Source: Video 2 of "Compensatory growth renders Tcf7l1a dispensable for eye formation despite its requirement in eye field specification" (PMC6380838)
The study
The authors study how the zebrafish eye forms from the eye field, a group of cells in the anterior neural plate, and what the transcription factor Tcf7l1a does in this process, using tcf7l1a mutants.

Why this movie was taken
It follows eye field cells in a living zygotic tcf7l1a-/- (Ztcf7l1a-/-) mutant embryo; a companion movie shows tcf7l1a+/- siblings. Green is GFP from the Tg(rx3:GFP) transgene, used to visualise eye field cells. Red is a membrane RFP counterstain, marking cell outlines. Embryos were immobilised in low melting point agarose with anaesthetic and filmed on a confocal microscope at 28.5°C. There is a single panel. The first frame is at 11 hours post-fertilisation, with one frame every 5 min; the file has 235 frames but only about 75 distinct ones, so many are repeats. No clock or scale bar is visible in the frames supplied, and the view orientation is not stated. The caption speaks of several embryos (n = 5); whether the file shows one or more is unsure.

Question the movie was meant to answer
How do the GFP-labelled cells, and the tissue they form, change in position and shape over time in the mutant?

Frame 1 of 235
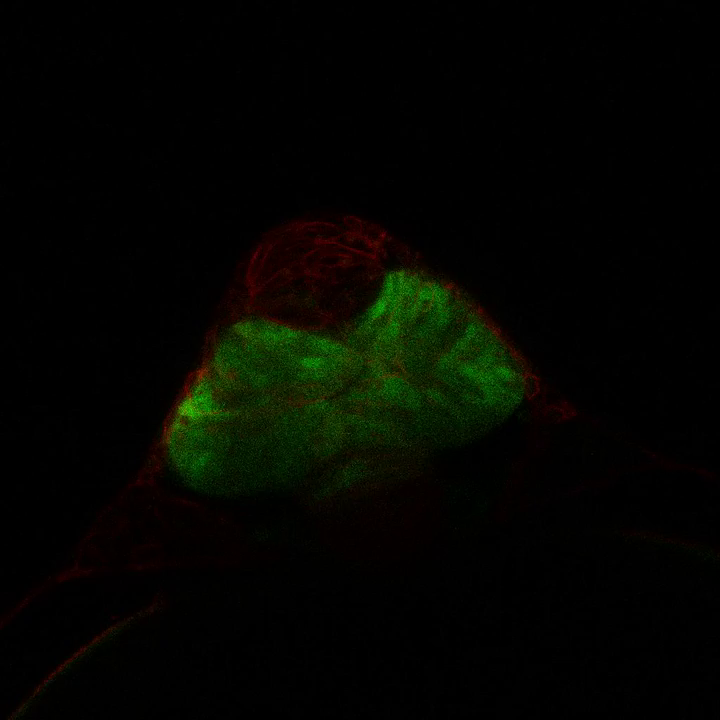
The eye field, the part of the anterior neural plate that will make both eyes, is already a cohesive mass of rx3:GFP-positive cells in this Ztcf7l1a-/- embryo, and it bulges toward both sides of the head as if optic vesicle outgrowth is beginning. In normal zebrafish, Rx3 gives these cells retinal identity and helps keep them apart from neighbouring telencephalic cells. They then elongate, polarise into an epithelium and move outward as paired vesicles. Tcf7l1a mainly represses Wnt/β-catenin target genes, and Wnt signalling opposes anterior fates, so the experiment asks how eye-forming tissue behaves without zygotic Tcf7l1a.

Many GFP-positive cells look elongated, some lying roughly perpendicular to the lateral edge, which fits early epithelial organisation. The GFP domain is still continuous across the middle, so the two eye primordia have not separated. A GFP-negative, membrane-RFP-labelled cell group, probably prospective telencephalon, sits in the notch between the lobes with a sharp boundary, suggesting the two fates are already segregated. A thin GFP-negative layer, probably surface ectoderm, covers the flanks.

GFP varies from cell to cell, perhaps reflecting transgene activity or depth. The lobes differ in shape, but a tilted section could explain that, and size cannot be judged without the sibling.

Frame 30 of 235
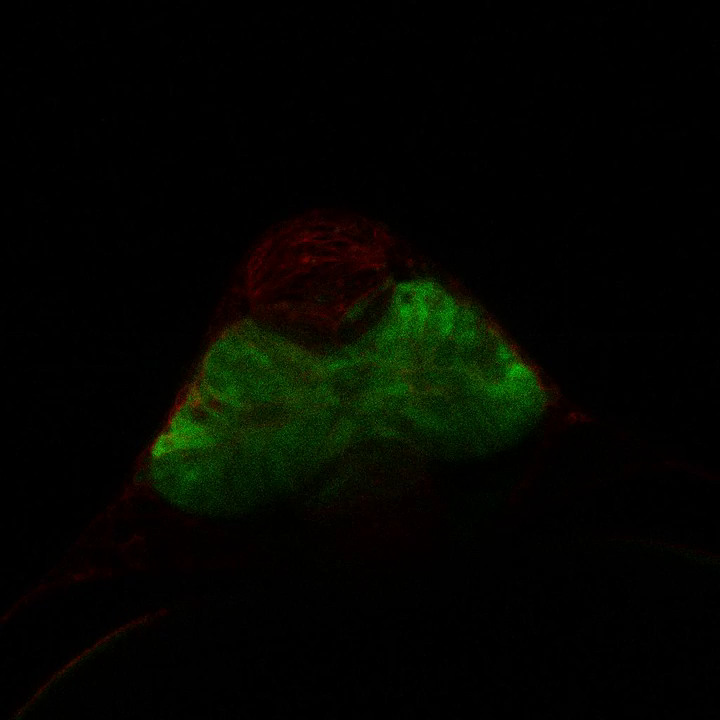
The eye field is evaginating in this mutant: the single GFP-positive mass is becoming two optic vesicles joined by a bridge that has just begun to thin. Both lobes advance sideways, gradually and in opposite directions, while the top of the head stays in place, so whole-embryo drift would not produce this; together they widen the eye field by about a tenth. The lobes also begin to descend along the flanks, away from the probable telencephalon. The middle thins from both faces: the notch under the GFP-negative, probably telencephalic cells deepens, and a concavity forms on the opposite side around a rounded, weakly labelled body. Published frontal sections place the hypothalamus there, below the eye field, with the telencephalon above it (PMC3898423), so this is probably prospective hypothalamus.

In normal zebrafish, cells leave the core of the eye field and intercalate into the growing vesicle walls. That could be happening here, but these frames do not track individual cells well enough to show it.

The fate boundary stays mostly sharp, although faint, elongated GFP-positive profiles outlined by membrane RFP now lie along the notch, perhaps stray eye field cells or tissue entering the plane. Losing zygotic Tcf7l1a has therefore not blocked the start of evagination; its rate needs the sibling.

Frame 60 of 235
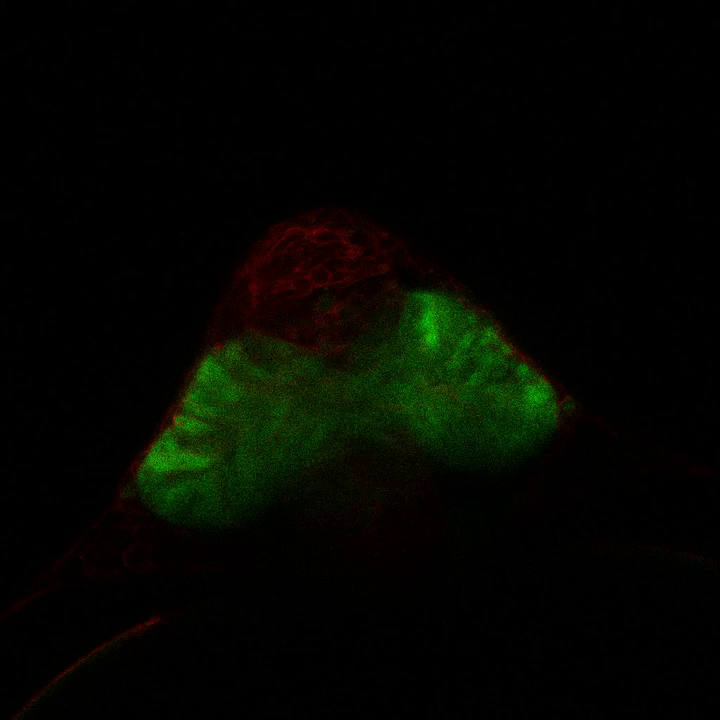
The optic vesicle walls are becoming more orderly epithelium while evagination continues in two directions. Along the outer face of both lobes, cells that were unevenly arranged now form a clearer row of GFP-rich wedges and columns, with their long axes roughly perpendicular to the surface. In normal zebrafish, marginal eye field cells polarise early beside laminin-rich matrix at the vesicle surface (PMC3898423), and a similar process is probably at work here.

The two lobes edge further apart and slide down the flanks, away from the top of the GFP-negative, probably telencephalic group, by about as much as they spread sideways. The top of the head does not move, so the vesicles are moving relative to the forebrain. The bridge remains continuous but thins to little more than half its first thickness and dims, perhaps because cells have moved into the vesicles, or because it lies deeper in the section; single cells cannot be followed well enough to tell.

The GFP-positive profile in the notch loses its bright outline and becomes part of a diffuse, dim GFP zone against the lobe's inner face. It could be a misplaced eye field cell joining the vesicle, or tissue leaving the plane, since neighbouring outlines also change from elongated to rounder.

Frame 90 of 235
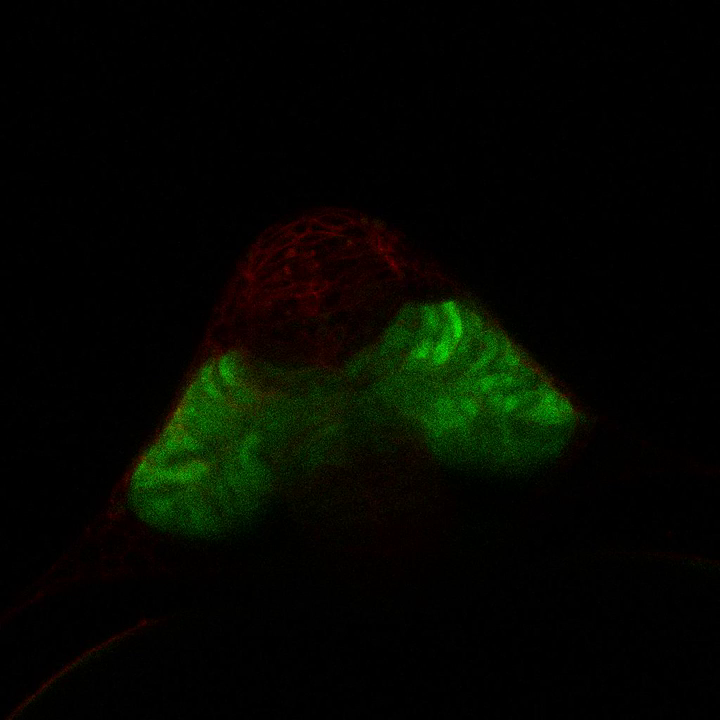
The eye tissue is resolving into two compact optic vesicles as the midline bridge empties of GFP signal. Each vesicle keeps moving outward and down the flank, while the bridge dims gradually and the inner edge of each vesicle becomes distinct, first in the larger lobe. The lobes brighten over the same period and total GFP in the section rises, so general bleaching does not explain the dim bridge. Cells leaving the midline for the vesicles would, but tissue dropping out of the optical plane could contribute.

Inside the vesicles, GFP-rich cells now stand out deeper and along the inner side as well as in the outer row. In normal zebrafish, cells intercalate to build inner and outer epithelial layers around a slit-like lumen; this may be that arrangement emerging, although no lumen is visible and cell paths cannot be traced.

Along the telencephalic border of the larger lobe, where the faint profile lay in the notch, a strip of dim, curved GFP-positive columns outlined by membrane RFP now lines the vesicle. In normal embryos, eye field cells caught in the prospective telencephalon appear to move into the eyes (PMC3898423); this would fit, but the cell was not tracked. The probable telencephalic cells stay almost free of GFP and fill the notch down to the bridge, so the boundary holds as the tissue reshapes.

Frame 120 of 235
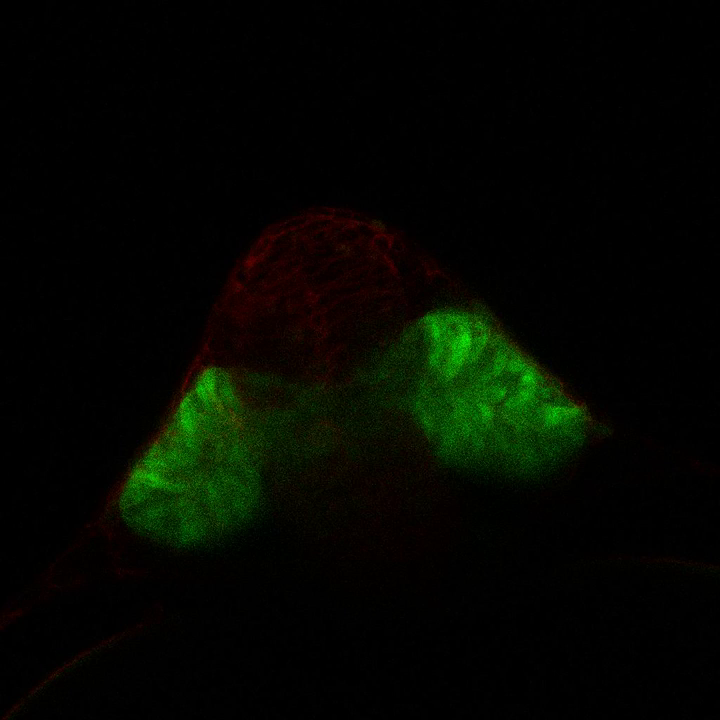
The two optic vesicles are separating further and consolidating, with epithelial order spreading into their depth, and the forebrain between them is starting to organise around a midline. In each vesicle, the inner and outer edges both shift away from the midline while its area stays about constant, so in this section the vesicles mainly move apart rather than enlarge. The bridge keeps dimming and persists mostly as a weak GFP-positive band beneath the probable telencephalon. That band could be tissue that will become the optic stalks, residual GFP in departing cells, or out-of-focus light.

GFP-rich columns lengthen inward from the outer face, and in the smaller vesicle they fan around a central region. In normal zebrafish, apical surfaces meet centrally as the lumen forms; this pattern fits that, but no open lumen is visible. Single columns change outline too much to trace, so intercalation remains an inference.

In the probable telencephalon, a rounded, strongly RFP-outlined cell sits near the midline from about frame 99 to 108, possibly a cell rounding up to divide. By frame 120 membrane RFP lines up there as a broken seam, with cells lying crosswise on either side. In normal embryos the telencephalon converges into a neural rod with divisions across the midline (PMC3898423), and this looks like the beginning of that.

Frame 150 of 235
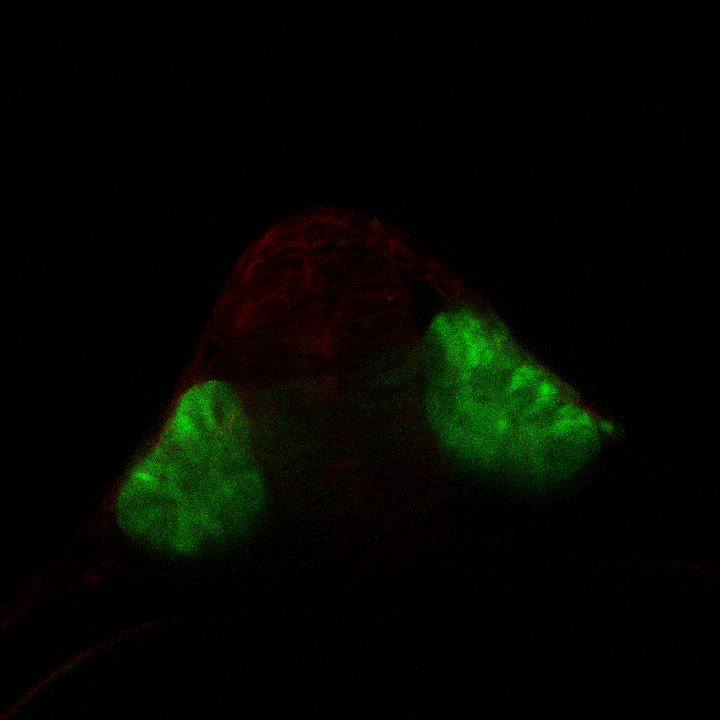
The optic vesicles are becoming rounded bodies set off from the forebrain, unequally on the two sides. The larger vesicle moves outward almost as a whole, by roughly a tenth of its width, and its inner face changes from a blurred junction with the bridge to a smooth convex edge. From about frame 140, a dark cleft widens where it meets the probable telencephalon and surface layer, perhaps a matrix-filled space as the tissues part. The smaller vesicle mostly reshapes: its pointed end rounds up as columns fan through it, but its inner edge hardly moves.

The bridge fades to faint streaks, leaving optic stalk or out-of-plane tissue possible. Outer-wall columns persist; no lumen is visible.

The midline seam of membrane RFP in the probable telencephalon strengthens and extends, flanked by crosswise cells, which fits a neural rod whose two halves meet. Beside the seam, a rounded cell seen from about frame 125 stretches across the tissue by 133 and is replaced by two smaller rounded outlines at 138. This is probably a division oriented across the midline, like those that place daughters on both sides in the normal telencephalon (PMC3898423).

A small GFP-positive profile at the larger vesicle's outer tip brightens, with a dimmer, RFP-outlined one beyond it; they could be peripheral cells or vesicle edge.

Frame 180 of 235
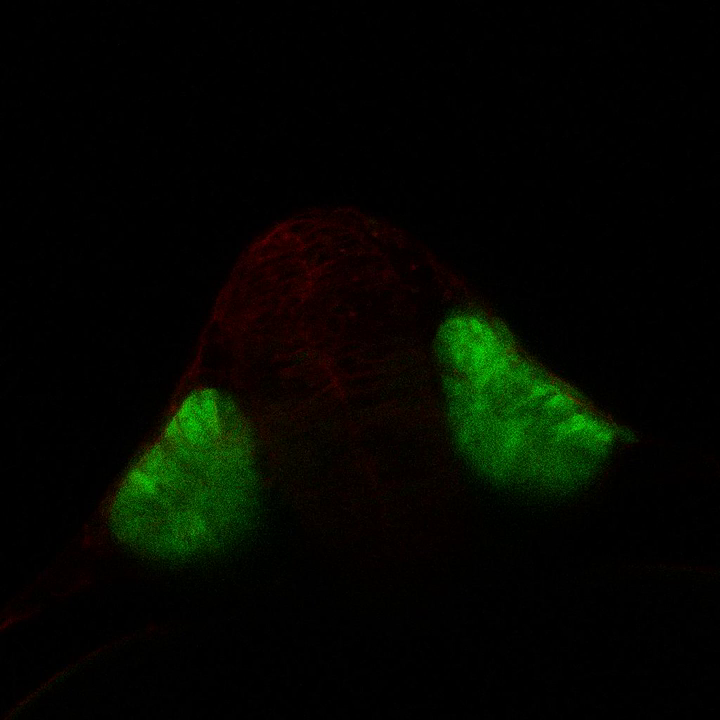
The optic vesicles have almost finished separating in this section and are now mainly changing shape. Both drift slightly further from the midline and down the flanks, slowly and in opposite directions. The larger vesicle's outer end tapers against the surface layer, and the bright GFP-positive profile there becomes continuous with that tip, so it was more likely vesicle edge than a stray cell. A fainter GFP-positive profile outlined by membrane RFP stays distinct just beyond it, and could be a separate peripheral cell.

GFP in the bridge falls nearly to background. From about frame 168, crosswise, membrane RFP-outlined cells and a sharper seam become visible at the lower end of the probable telencephalon, then a fainter stretch appears deeper, where the bridge joined the forebrain. GFP-negative neural tissue may be closing in behind the departing eye cells, or a drifting plane may reveal tissue already there. A dark gap also opens between the probable telencephalon and the surface layer beside the smaller vesicle, matching the cleft on the other side.

GFP-rich columns persist along the larger vesicle's outer wall, becoming thinner and more slanted. In the smaller vesicle the columns blur, leaving a bright group in the outer wall next to a broad area of lower GFP. No lumen is visible.

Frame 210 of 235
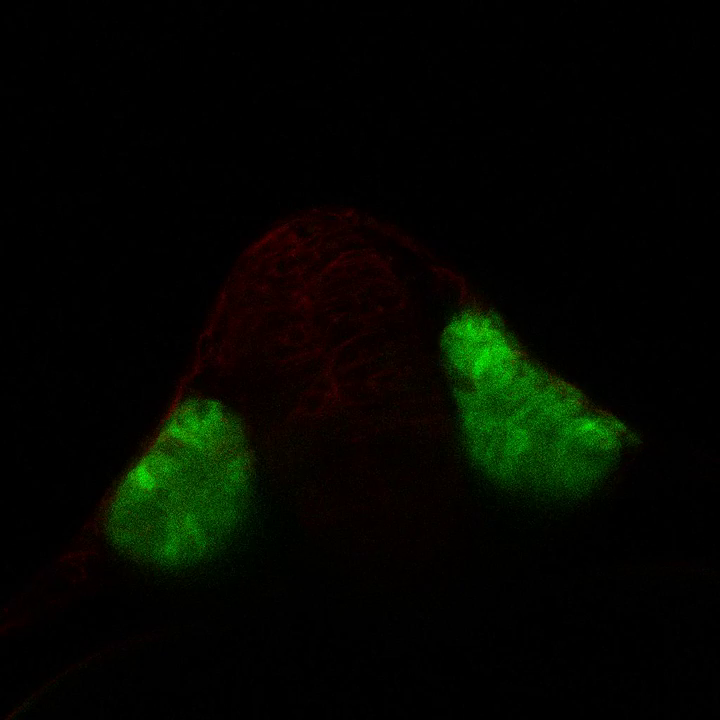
The optic vesicles keep edging away from the midline, but slowly, so this interval is mostly a refinement of separation already achieved. Both inner edges retreat slightly. The larger vesicle's inner face slopes more steeply away from the forebrain, making the vesicle more tapered, and almost no GFP remains between the two.

Within the smaller vesicle, the contrast between cell groups persists and sharpens a little: the bright group in the outer wall and the broad dim area beside it stay side by side. A pattern that lasts this long is more likely cells differing in reporter level, or a stable difference in depth, than rapid rearrangement. No lumen can be identified.

At the lower end of the seam in the probable telencephalon, a short, bright, oblique stretch of membrane RFP forms from about frame 189 to 202. At frame 206 it borders a small round dark space, and at 210 a rounded cell outline occupies that place. This could be a cell rounding up beside the midline to divide, or a dying cell; neither daughters nor fragments are seen. The crosswise cells nearby become more curved and the upper seam harder to follow, but the tissue changes no more between frames than elsewhere in the movie, so an abrupt shift of optical plane is unlikely.

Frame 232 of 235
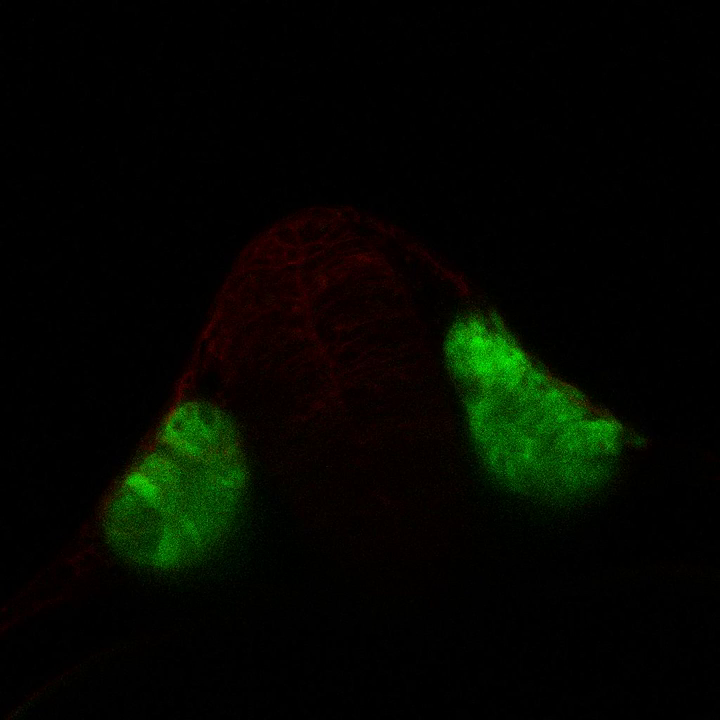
The optic vesicles have nearly stopped moving apart, and what changes now is mostly inside them. Their inner edges stay almost in place, and the space between them remains without appreciable GFP, so the separation is stable in this section.

In the smaller vesicle, the broad dim area near the outer wall gains a sharper border, and the long-lived bright group beside it becomes a short band pointing inward. The dim area is several columns wide, so it is more likely a cluster of cells with less GFP, or tissue at another depth, than a single rounded cell. A thin dark line also crosses the vesicle nearer the telencephalon, perhaps a boundary between cell groups; it is not clearly a lumen. In the larger vesicle, GFP brightens near the telencephalic end while slanted columns blur.

In the probable telencephalon, the rounded cell outline beside the lower midline is still clear at about frame 215 to 219, then breaks up and is lost by the end without a clear pair of daughters. Meanwhile the midline seam of membrane RFP becomes continuous and straight through most of the depth of this tissue, flanked by crosswise cells. The two halves of the forebrain thus stay organised around a common midline, as expected of a neural rod.

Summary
Eye field cells share an Rx3-dependent identity, marked here by rx3:GFP. They probably evaginate by polarising, leaving the midline and packing into the walls of paired vesicles. The file holds 55 distinct images, each shown about four times, so at 5 min apart it spans about 4.5 h, from 11 to about 15.5 hpf. The absence of a lens or optic cup at the end fits that.

At 11 hpf the eye field was one continuous mass, already bulging sideways between the GFP-negative, probably telencephalic cells and a weakly labelled body, probably hypothalamus. By frame 60 (about 12 h 10 min) the lobes had moved apart and down the flanks, with columnar cells along their outer walls. By frame 120 (about 13 h 20 min) they were compact vesicles joined by a dim bridge. By frame 180 (about 14.5 h) the bridge was nearly gone. Total GFP in the section rose and then held steady as the bridge dimmed, so cells leaving, or tissue leaving the plane, explains this better than bleaching or reporter shutdown. From then to frame 232, separation slowed while the vesicles reshaped. Meanwhile, from about frame 120, forebrain cells lay crosswise beside a midline seam.

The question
The movie answers this clearly for tissue shape and partly for cells. In this Ztcf7l1a-/- section, one GFP-positive eye field becomes two separate optic vesicles. They spread sideways and descend along the flanks by similar amounts, steadily until about frame 180 and little afterwards. Their midline connection thins from the start and is lost mainly between frames 60 and 180. Zygotic Tcf7l1a is therefore not needed for evagination or for columnar organisation along the outer wall.

The one tcf7l1a+/- sibling movie shows the same sequence. In both, bridge GFP relative to the lobes falls to about 0.4 by frame 60, 0.1 by frame 120 and 0.05 by frame 150, so this mutant shows no obvious delay in separation. Size cannot be compared, because neither movie has a scale and the sections differ. Other work reports smaller eyes in these mutants at 30 hpf that later recover, and loss of the eye field when Tcf7l1b is also reduced (PMC6908431). Tcf7l1b, and perhaps maternal Tcf7l1a, could therefore support what is seen here. Individual paths cannot be followed, so intercalation remains inferred.

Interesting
1. The boundary between eye and probable telencephalon stays mostly sharp from frame 1, even though a Wnt-target repressor is missing, and faint GFP-positive profiles on the telencephalic side give way to columns lining the vesicle (frames 22 to 79). Cell sorting may not depend on zygotic Tcf7l1a. I am moderately confident of the sharpness, less that these cells joined the eye. A telencephalic marker such as emx3, with border cells tracked in 3D, would test it.

2. As the bridge empties, the forebrain gains crosswise cells and a midline seam (from about frame 120), with a probable division across the midline (frames 125 to 138). The sibling shows a seam by about frame 90 in its own section. Neural rod assembly may be linked to eye cell departure. Confidence is moderate for the organisation and low for the link. Volumetric imaging with an apical marker (Pard3 or ZO-1), and rx3 mutants in which evagination fails, would test it.

3. A multi-cell patch of low GFP lies beside a bright group in the smaller vesicle from about frame 120, and its contrast deepens modestly by frame 232. It could reflect uneven rx3 activity, emerging regional identity or depth. Confidence is low. Nuclear-marker stacks, followed by rx3, vsx2 and RPE-marker staining, would distinguish these.

